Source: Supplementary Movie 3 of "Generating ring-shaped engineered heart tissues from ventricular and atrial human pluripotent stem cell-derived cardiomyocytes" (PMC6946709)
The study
The authors differentiate human embryonic stem cells (HES3-NKX2-5 eGFP reporter line) into ventricular or atrial heart muscle cells, embed about 2 million of them in collagen cast in circular molds to make ring-shaped engineered heart tissues (EHTs), and compare the electrical, drug-response and mechanical properties of the two kinds.

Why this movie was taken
It is part of the tissue-level optical mapping of ventricular EHTs in their own spontaneous rhythm, without pacing. Tissues are loaded with the voltage-sensitive dye Di-4-ANBDQBS, whose fluorescence changes with membrane voltage, and filmed with a high-speed EM-CCD camera on a fluorescence macroscope. Blebbistatin is added to prevent motion artifacts. The picture is greyscale; the text does not say whether brighter or darker means depolarised. The movie opens with a title card; the last frame shows a single recording labelled "Ventricular EHT2", so more than one tissue is probably shown in turn. No clock or scale bar is visible in the frames supplied, and frame rate and playback speed are not stated.

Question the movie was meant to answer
During spontaneous rhythm, where in each ventricular tissue does the voltage signal change, when, and in what spatial pattern?

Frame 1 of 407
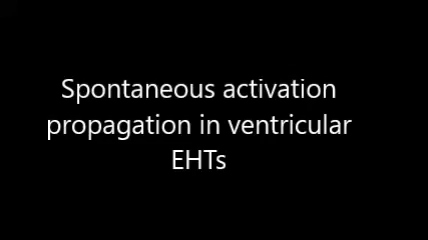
The system is a ring of human ventricular-like heart muscle, about 2 million stem cell-derived cardiomyocytes that have compacted a collagen gel into one tissue. In such tissue, each cell fires when sodium current, and in immature cells also calcium current, drives its membrane from rest to a positive plateau; potassium currents then repolarise it. Gap junctions, largely connexin 43, pass current to neighbours, so one cell's upstroke can bring the next to threshold and a wave spreads. Adult ventricular muscle normally waits for a pacemaker, but stem cell-derived cells are immature: low inward-rectifier potassium current, together with pacemaker current and calcium cycling, lets some drift to threshold unaided.

Without pacing, the tissue must therefore choose its own starting site. A closed ring makes this informative: a single focus should send two fronts around opposite arms to collide and extinguish, whereas a wave travelling one way could re-enter. Di-4-ANBDQBS in the membranes reports voltage, and blebbistatin blocks myosin, uncoupling contraction from excitation, so signal changes should reflect voltage rather than movement.

For now only the title card, announcing spontaneous propagation in ventricular EHTs, is present. No tissue is visible, so its rhythm, origin and electrical state remain unknown.

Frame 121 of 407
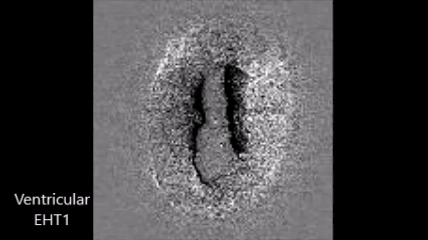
The first tissue, EHT1, is a closed ring of muscle around a long, narrow lumen, wider at one end. The cells have probably pulled the collagen inward, because cardiomyocytes and any stromal cells keep compacting such gels after casting.

The two long arms differ in signal: one is mostly bright across its width, while the other is darker except along its outer rim. If this is voltage, the arms are in different phases of the action potential, perhaps in late recovery from a beat fired before the recording opened. Uneven dye loading or processing could also contribute, and without a known polarity or neighbouring time points neither an origin nor a direction can be assigned.

Both lumen margins are strongly dark, and parts of the outer rim are bright. One moment cannot tell muscle held at a different voltage from walls that have shifted slightly, so residual movement despite blebbistatin is possible but not shown. The arm interiors are safer evidence than the edges.

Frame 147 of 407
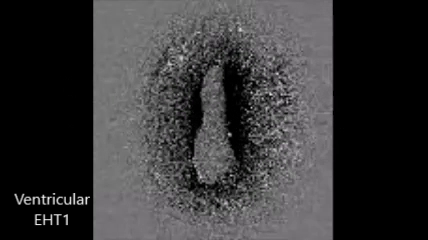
EHT1 fires one spontaneous action potential that sweeps the whole ring in about three frames. It starts in a short strip on the lumen side of the upper part of one long arm, the arm that was darker in my last note, while the rest of the ring is still quiet. One front then fills this first arm toward the wide end; the other rounds the narrow end of the lumen and runs down the opposite arm. The lower opposite arm and the adjoining wide end fire last, so the fronts probably meet there, although the meeting itself is not resolved. This is what a focus in the first arm would do if a few cells there drift to threshold, but the strip could also be where a deeper focus breaks through.

Each region stays bright for only about 7 frames and clears in roughly the order it fired, without re-entry, as expected when fronts meet refractory tissue. Bright therefore probably marks depolarisation. It fades sooner than a ventricular plateau should, so the movie may display rate of voltage change, and the darkness deepening along both arms would be slower repolarisation by potassium currents.

The arm contrast in my last note faded before the beat, and the lumen margins darken broadly without lasting movement. During recovery a small patch on the outer shoulder between the first arm and the narrow end glows alone for several frames, recruiting no neighbours.

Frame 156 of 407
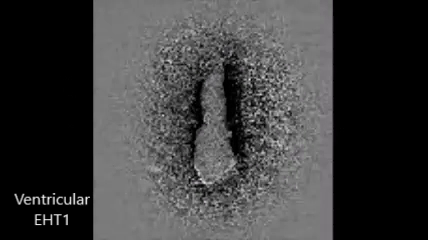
EHT1 is quiet between beats: no second surge enters either arm, so the ring is probably completing repolarisation or already resting. The dark signal left after the wave hardly changes. The bands beside the lumen stay dark in both arms, easing by only about a tenth with frame-to-frame flicker, and are still broadest in the arm opposite the first; the narrow and wide ends also remain dark. There is no travelling front. That suits tissue in which potassium currents have already brought most cells back toward negative voltage, so that little more happens until the next upstroke.

The persistent inner band need not mean that those cells recover last. The muscle may be thickest there and give more dye signal, or the walls may carry slight residual movement; so treating all the darkness as repolarisation was too confident. The outer tissue is too noisy to time its recovery. The quiet ring still argues against a wave re-entering around the lumen.

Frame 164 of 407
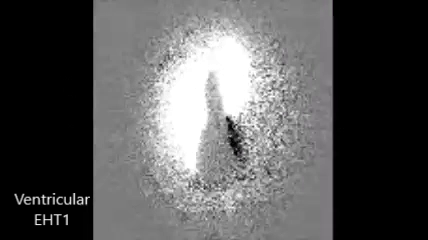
EHT1 fires a second spontaneous beat from the same place as the first. After a quiet interval, a short strip beside the lumen in the upper first arm depolarises alone; in the next frame the excitation fills that arm's upper and middle length while the narrow end shows only a weak signal. One front then runs down the first arm toward the wide end, as the other rounds the narrow end into the upper half of the opposite arm. The rest of that arm is still unexcited. This strengthens the case for a focus within the first arm, though the strip could still be where a deeper focus breaks through. The repeated site suggests that the same cells set the rhythm, probably by slow diastolic depolarisation, with gap-junction current recruiting the rest.

The dark band persisted almost until the upstroke, and the wave readily invaded it. That tissue was therefore excitable, so the darkness more likely reflects resting voltage relative to the movie's baseline than unfinished repolarisation. The quiet gap also favours renewed focal firing over continuous re-entry.

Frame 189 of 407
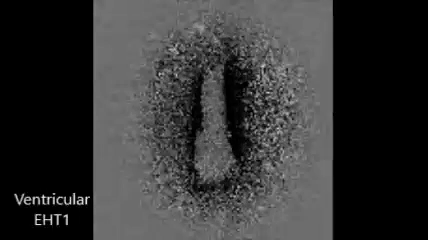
EHT1 completes its second beat and falls quiet. The two fronts launched from the first arm recruit the rest of the opposite arm and the wide end, while the upper first arm, excited earliest, is already fading. They probably meet around the wide end or the lower opposite arm, although the collision itself is not resolved. No excitation re-enters the first arm, presumably because cells behind each front still have inactivated sodium channels and each front therefore runs into refractory muscle.

The signal passes briefly near neutral, then darkens along both arms without a travelling front and stays dark beside the lumen, most widely in the later-excited arm. My last note dismissed repolarisation too broadly: the deepening may be potassium currents restoring negative voltage, and the lasting darkness the rested state. Residual relaxation remains possible at the lumen edge. With no third beat yet, the pacemaking cells are probably still drifting toward threshold.

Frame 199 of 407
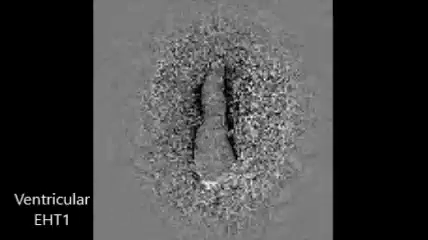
EHT1 fires a third spontaneous beat by nearly the same route, strengthening the case for one stable focus in the first arm. Excitation first shows in the upper half of that arm beside the lumen, with the narrow end just beginning to brighten, and then takes in much of the arm, the narrow end and the top of the opposite arm. Two fronts advance toward the wide end and leave the lower opposite arm as the last clearly unexcited patch. They probably collide there or around the wide end, although the meeting itself is not resolved.

The bright signal clears in roughly the order it arrived: first arm and narrow end, then the opposite arm, with a small remnant at the wide end. Each region therefore gives a similarly brief signal after its upstroke, and no front re-enters, presumably because cells behind are refractory.

Dark lumen margins return almost as soon as brightness clears, probably too early for a rested state, so my last reading of that darkness is doubtful, at least at the edge. Slight residual contraction or signal filtering could produce it.

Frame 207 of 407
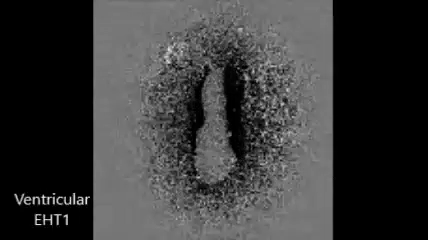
EHT1 is recovering from its third beat, probably as potassium currents overtake waning calcium current and restore negative voltage. The last remnant of excitation at the wide end goes out almost at once. Darkness then builds gradually instead of sweeping as a front: it broadens beside the lumen, most in the later-excited arm, spreads diffusely through the first arm, and reaches the rim of the wide end late. The later-excited arm's outer muscle stays brighter than the first arm's. This rough order resembles activation, which supports repolarisation, although uneven dye signal or slight residual relaxation could contribute, especially at the lumen edge. My last note's doubt therefore applies mainly to the thin early margin, not this broader darkening.

The patch on the outer shoulder, between the first arm and narrow end, brightens again and persists without recruiting its neighbours, as it did after the first beat but hardly at all after the second. It is not a fourth beat; it may reflect local movement or poorly coupled cells that recover slowly or fire late, and does not by itself identify the pacemaker.

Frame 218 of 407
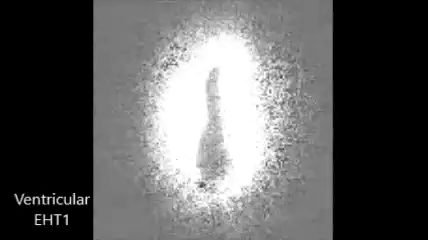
EHT1 fires a fourth spontaneous beat, but the excitation now emerges around the narrow end. The surge first fills that end and the upper parts of both arms to nearly equal depth, while the lower arms and wide end are still unexcited. The two fronts then run down the arms together, carried by sodium current and gap-junction coupling. The last clearly unexcited patch is on the wide end's inner margin, toward the first arm, so the fronts probably meet near there.

That shift weakens my claim of one stable focus in the first arm: the leading pacemaking cells may have moved, as can happen when several weakly automatic groups compete, or an unchanged site may have exited by another path.

Before the beat, the dark bands thin slightly, consistent with slow diastolic depolarisation but also with baseline drift. The shoulder patch fades before the upstroke and then brightens with its neighbours rather than ahead of them, which argues against it being the pacemaker. The lumen's apparent narrowing may be scattered fluorescence rather than contraction.

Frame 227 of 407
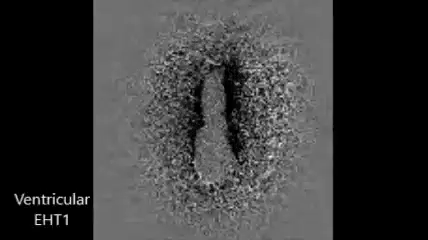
EHT1 completes its fourth beat and begins to recover. The two fronts close the last gap at the wide end, on its inner margin toward the first arm, and the whole ring is briefly bright. They very probably collide and extinguish there, since no excitation continues into either arm, presumably because sodium channels behind each front are still inactivated. The signal then clears roughly in activation order: the narrow end and the upper parts of both arms fade first, then the lower arms, leaving a shrinking remnant at the wide end where excitation arrived last.

Darkness follows more gradually, widening beside the lumen without a front, as potassium currents probably restore negative voltage. It is again broadest in the arm opposite the first, although this time both arms fired almost together. That weakens my earlier link between this asymmetry and activation order; a fixed difference in muscle thickness, dye signal or residual motion now seems likelier.

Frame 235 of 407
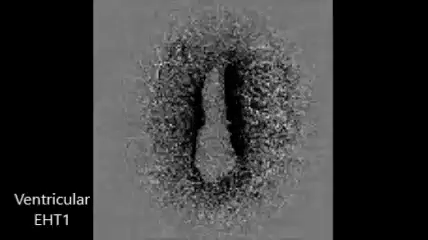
EHT1 is still repolarising after its fourth beat, and no new excitation appears. Potassium currents are probably finishing the return to negative voltage, now including the muscle that fired last. At the wide end, the last bright trace along the inner margin disappears early. A dark rim then replaces it, while the dark bands beside the lumen lengthen and thicken toward that end, especially in the lower part of the arm opposite the first. Most of this happens in the first half of the interval; afterwards the pattern changes little.

Darkening therefore reaches the wide end last, as activation did. My last note weakened the link with activation order too far: the side-to-side difference may be fixed, but the narrow-to-wide sequence still fits repolarisation following the wave. Residual relaxation could still darken the lumen edge.

The opposite arm's outer muscle stays brighter and noisy without a spreading front, so it shows neither a fifth beat nor re-entry.

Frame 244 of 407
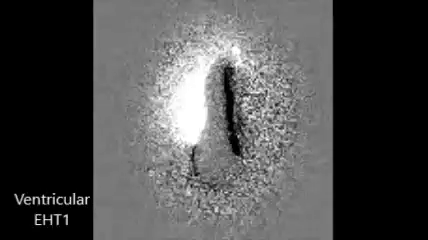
EHT1 fires a fifth spontaneous beat, and its leading site is back in the first arm: a short strip of muscle on the lumen side of the upper first arm depolarises while the rest of the ring stays quiet, as in the first two beats. From there the excitation spreads both ways. One front fills most of the first arm toward the wide end, while the other rounds the narrow end and just reaches the top of the opposite arm. The rest of that arm and the wide end are still unexcited.

The return to the same strip favours focal automaticity in the first arm, so the narrow-end start of the fourth beat now looks more like a temporary shift or different exit path than a lasting relocation. The strip could still be where a deeper focus breaks through.

Beforehand, the dark bands in both arms hold nearly steady until the strip fires, so no clear diastolic drift is resolved across the ring; only the cells at the focus need drift to threshold. The quiet interval and local onset again argue against re-entry.

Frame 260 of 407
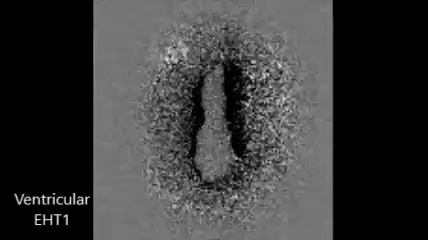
EHT1 completes its fifth beat and begins to recover. The two fronts from the first arm quickly recruit the opposite arm and the wide end; the lower opposite arm and the adjoining part of the wide end fire last. The upper first arm, where this beat began, then fades while the opposite arm and wide end are still bright; the last glow lies along the wide end toward the opposite arm. The fronts therefore probably meet on that side of the ring, where refractory muscle presumably stops them.

Darkness then widens beside the lumen more slowly and without a front, reaching the wide end's rim late, as expected if potassium currents restore negative voltage. It is again broadest in the opposite arm.

The shoulder patch brightens again about 12 frames after the onset and recruits no neighbours. It has now done so after the first, third and fifth beats, but only faintly after the second and not detectably after the fourth. Random noise is therefore unlikely; poorly coupled cells that respond late to only some beats, slow local repolarisation, or residual motion remain possible.

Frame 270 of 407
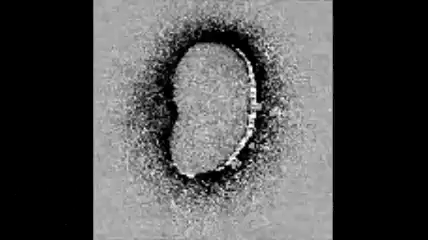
EHT1 stays quiet through the end of its recording, so it is probably still recovering or resting between beats; no sixth beat or re-entrant front appears. The shoulder patch fades early without recruiting its neighbours, while the dark bands beside the lumen only fluctuate. Five separated beats, four apparently led from the first arm, still favour focal automaticity over continuous re-entry.

The movie then cuts to a different ring, not yet labelled but probably EHT2. Its muscle surrounds a much wider, kidney-shaped lumen, perhaps because its cells compacted the collagen differently or the ring relaxed into another shape off the mold.

Its inner muscle is dark almost all the way round. If EHT1's signal convention holds, most of this tissue is not in an upstroke, but a single moment cannot separate rest from repolarisation. The thin bright line along one lumen margin, hugging the edge beside dark muscle, is more likely slight residual movement than a propagating action potential. No origin or direction can be assigned yet.

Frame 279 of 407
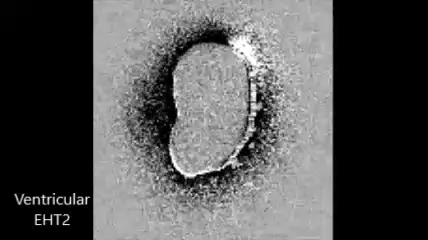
EHT2, now confirmed by its label, starts a spontaneous beat from a single focus. A short block of muscle depolarises where the convex wall curves into one end of the lumen, while the rest of the ring remains unexcited. The block already extends outward from the lumen edge, so the triggering cells could lie anywhere within it, or it could be where a deeper focus breaks through. Neither front has yet travelled far, so spread in both directions is expected but not shown.

The muscle was steadily dark beforehand, and part of it then fired, so that darkness mainly reflects excitable, resting tissue, probably waiting for a few cells to drift to threshold.

The bright line on the convex lumen margin was there throughout, so it is not a wave. A similar line, present from the start at the far corner of the lumen, strengthens over the last few frames before the focus fires and extends along the far end and concave wall beside unexcited muscle. Because it begins before any visible upstroke, a contractile tug through the collagen is a poor explanation; scattered or filtered signal is likelier.

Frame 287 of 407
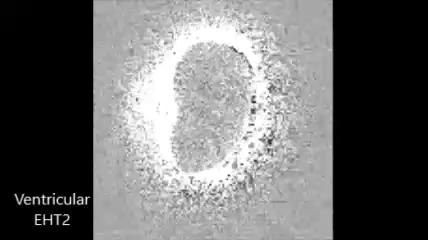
EHT2's single focus recruits the whole ring. Two fronts leave it: one rounds the nearby end of the lumen toward the concave wall, while the other runs down the convex wall and around the far end. Most of the concave wall fires after the convex wall, and the last unexcited strip lies on the inner margin where that wall turns into the far end. The fronts therefore probably collide there, where refractory muscle on both sides would extinguish them.

The spread is fast, but the signal then stays high almost everywhere, including near the origin, with only slight thinning along the convex wall and far end. That looks like an action potential plateau, in which calcium current balances potassium current, so my earlier suggestion that the movie shows rate of voltage change is weakened.

The convex lumen edge reverses to dark speckle during the beat. The line that appeared along the concave wall vanishes as the wave arrives, so a contractile tug now seems less likely there than an edge or processing effect.

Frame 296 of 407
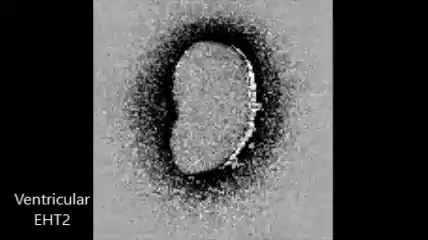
EHT2 repolarises in an ordered sweep, probably as potassium currents overtake waning calcium current. Recovery first becomes clear at the shoulder where the beat began and along the convex wall. It then takes in the nearby end and the far end, leaving the middle of the concave wall, especially its outer muscle, bright longest before it too darkens. Cells that fired early thus broadly recover early, and no front re-enters.

The match is incomplete: the last strip to fire, where the concave wall meets the far end, darkens before the mid-concave wall. Cells there may have longer action potentials, or thicker muscle may give more signal.

The ring has returned to the darkness it held before the beat, which favours voltage level over rate of change and suggests near-resting muscle. The convex lumen edge turns bright again, opposite to its muscle, while other margins brighten briefly as neighbouring muscle recovers. The lumen hardly changes shape, so signal processing or slight movement is likelier than conduction.

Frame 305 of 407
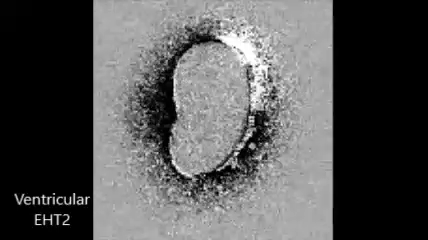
EHT2 fires a second spontaneous beat from the same shoulder where the convex wall curves into the nearby end. The ring stays dark and quiet for most of the interval, then a small block on the lumen side of the shoulder depolarises alone, and one frame later the shoulder is excited across much of its width. One front has reached about halfway down the convex wall, ending sharply at unexcited muscle, while the other has only begun rounding the nearby end. The concave wall and far end have not fired. The repeated site after a quiet gap favours one dominant pacemaking group, probably drifting to threshold on pacemaker current and calcium cycling, over re-entry. The site could instead be the exit point of a deeper focus, and the unequal spread may mean uneven coupling or an origin nearer the convex wall.

Beyond the fronts, the darkness thins, perhaps through early depolarisation or signal filtering.

The convex lumen edge turns dark only beside fired muscle and stays bright beside resting muscle. That local reversal makes an edge effect likelier than whole-wall movement.

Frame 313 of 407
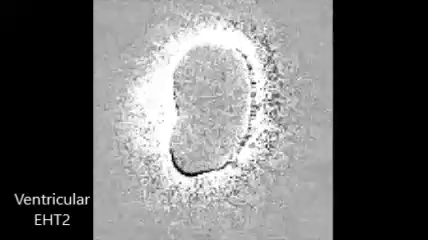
EHT2's second beat captures the whole ring and enters its plateau. The front on the convex wall runs through its remaining half and into the far end, while the other rounds the nearby end, leaving the middle and lower concave wall as the last large unexcited region. That region then fires too quickly to resolve the meeting, but the fronts probably collide there or at its turn into the far end, much as in the first beat. No re-entry follows.

The muscle then stays depolarised, as calcium current holds potassium current in balance. The outer convex wall and shoulder, among the earliest to fire, are already becoming darkly speckled, while the concave wall remains bright, so repolarisation is probably starting in activation order.

A dark line develops along the far end's lumen margin and lengthens mainly after its muscle has fired. That delay suits slight residual contraction following the calcium rise, so my preference for a pure edge effect was too firm, although signal processing remains possible.

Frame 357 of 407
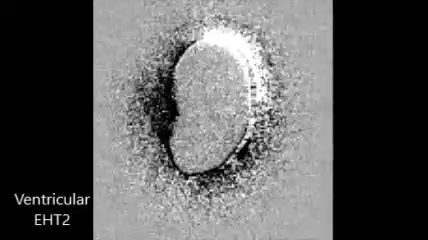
EHT2 completes its second beat, fires a whole third one, and begins a fourth. Both new beats emerge from the same shoulder, with one front running down the convex wall and the other rounding the nearby end while the concave wall still rests. All four onsets are about 26 movie frames apart, so one pacemaking group probably drives a regular rhythm, with its cells drifting to threshold during the dark, quiet phase.

In the third beat, activation takes only a few frames, as expected for inward-current upstrokes relayed through gap junctions. The plateau outlasts it. Repolarisation then clears the shoulder and most of the convex wall first and the mid-concave wall last, repeating the first beat's order. The ring rests before firing again, which argues against re-entry.

The far-end dark margin shortens during this plateau and reappears beside still-unexcited muscle, so my residual-contraction reading is weakened; an edge or processing effect is likelier.

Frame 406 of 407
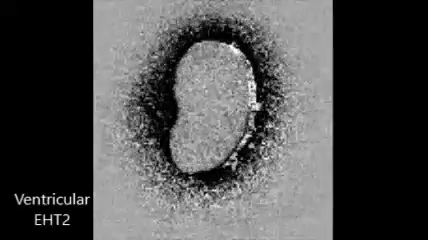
EHT2 recovers from its fourth beat, fires a fifth and returns to rest, apparently driven by the same pacemaking group. The fifth beat again emerges at the shoulder about 26 movie frames after the fourth. Its fronts enter the convex wall and round the nearby end while most of the concave wall rests; within about three frames the whole ring is depolarised.

After the plateau, probably held by calcium current, repolarisation becomes clear first at the inner shoulder and along the convex wall, while the concave wall stays bright down toward the far end. The mid and lower concave wall recovers last, about 2 to 3 frames after the shoulder, with the turn into the far end, which fired last, slightly ahead of it. This repeats the order of the first beat, small mismatch included, so the pattern is a stable property of the ring. The thin bright margin left along the lower concave wall lies beside muscle already dark and is probably an edge effect. Darkness then deepens gradually, as expected if potassium currents finish restoring negative voltage.

The ring ends dark and quiet except for a small spot on the lumen side of the shoulder, which brightens in the last two frames, as it did just before earlier upstrokes. A sixth beat is due at about this moment and may be starting. Five focal beats separated by rest argue strongly against sustained re-entry here, although whether the shoulder holds the pacemaker or only its exit point remains unresolved.

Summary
Each ring is an electrically coupled loop of immature ventricular muscle that paces itself. A few cells probably drift to threshold, inward current drives their upstroke, and gap-junction current recruits their neighbours. After the title card, EHT1 fires five beats, with onsets at about frames 128, 162, 190, 216 and 243. Four start beside the lumen in the upper part of one long arm; the fourth emerges around the narrow end. In each beat, two fronts run round the lumen in two to three frames, meet around the wide end or lower opposite arm and die out, presumably in refractory muscle, and the ring then recovers and rests.

From frame 270, EHT2 fires five beats about 26 frames apart, near frames 279, 304, 330, 356 and 381. All emerge where the convex wall curves into one end of the lumen, and the lower concave wall fires last, about three frames later. Its depolarisation outlasts the spread, then clears broadly in activation order. A spot at the same shoulder brightens in the last frames, so a sixth beat may be starting. Neither ring shows re-entry. Brightness probably marks depolarisation, an assignment inferred from the spread rather than stated in the background.

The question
The movie answers this largely: clearly for the starting regions, route and order, less so for depth and absolute time. Both rings show local onset, spread round both sides of the lumen and late activation far from the start, separated by rest. In EHT1, frames 128, 162 and 243 catch the same short strip firing in the first arm, frame 190 a slightly later stage of that start, and frame 216 the narrow-end start. In EHT2, frames 279 and 304 show the shoulder onset, frame 281 the lower concave wall still unexcited, and frame 287 the fully depolarised ring. Collisions fall between frames. Depth is not resolved: in rabbit heart this near-infrared dye gathers signal from several millimetres of tissue (PMC4400155). Without frame rate or scale neither conduction velocity nor beating rate can be given.

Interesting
EHT1's first interval is long and the later ones nearly equal: roughly 34, 28, 26 and 27 frames. The fourth beat shifts its start to the narrow end but comes at most a frame or two early, so timing gives little support for a faster second pacemaker. A second automatic group firing just ahead of the usual one, or a different exit path, would both fit. One event makes this tentative. Longer recordings, with local ablation or cooling of each site, could test it.

A patch on EHT1's outer shoulder glows alone about 10 to 20 frames after onset in the first, third and fifth beats, only faintly after the second and not detectably after the fourth. I am fairly sure of the pattern, not of its cause. Poorly coupled cells that fire late on alternate beats could do this; so could residual motion. Simultaneous calcium imaging or a microelectrode in the patch, while pacing at several rates, would separate them.

EHT1's bright phase lasts about 7 frames at one site, EHT2's about 11. EHT2 may have longer action potentials, through more calcium current or less potassium current. I am moderately sure the signals differ, but not why; filtering, display contrast or playback could differ. The authors elsewhere report about 403 ms for 90% repolarisation in ventricular EHTs (PMC7979785); if EHT2's bright phase is near that, its 26-frame cycle would last roughly one second, which is only a guess. Microelectrode recordings at matched pacing, with calcium- or potassium-channel blockers, would tell.

EHT2's shoulder and convex wall recover 2 to 3 frames before its mid-concave wall in every beat. The local bright phase varies by only about one frame round the ring, so later activation explains most of the delay; slightly longer action potentials in the mid-concave wall than in the lower convex wall could add to it. Pacing from the concave wall should largely reverse the order if activation sets it.

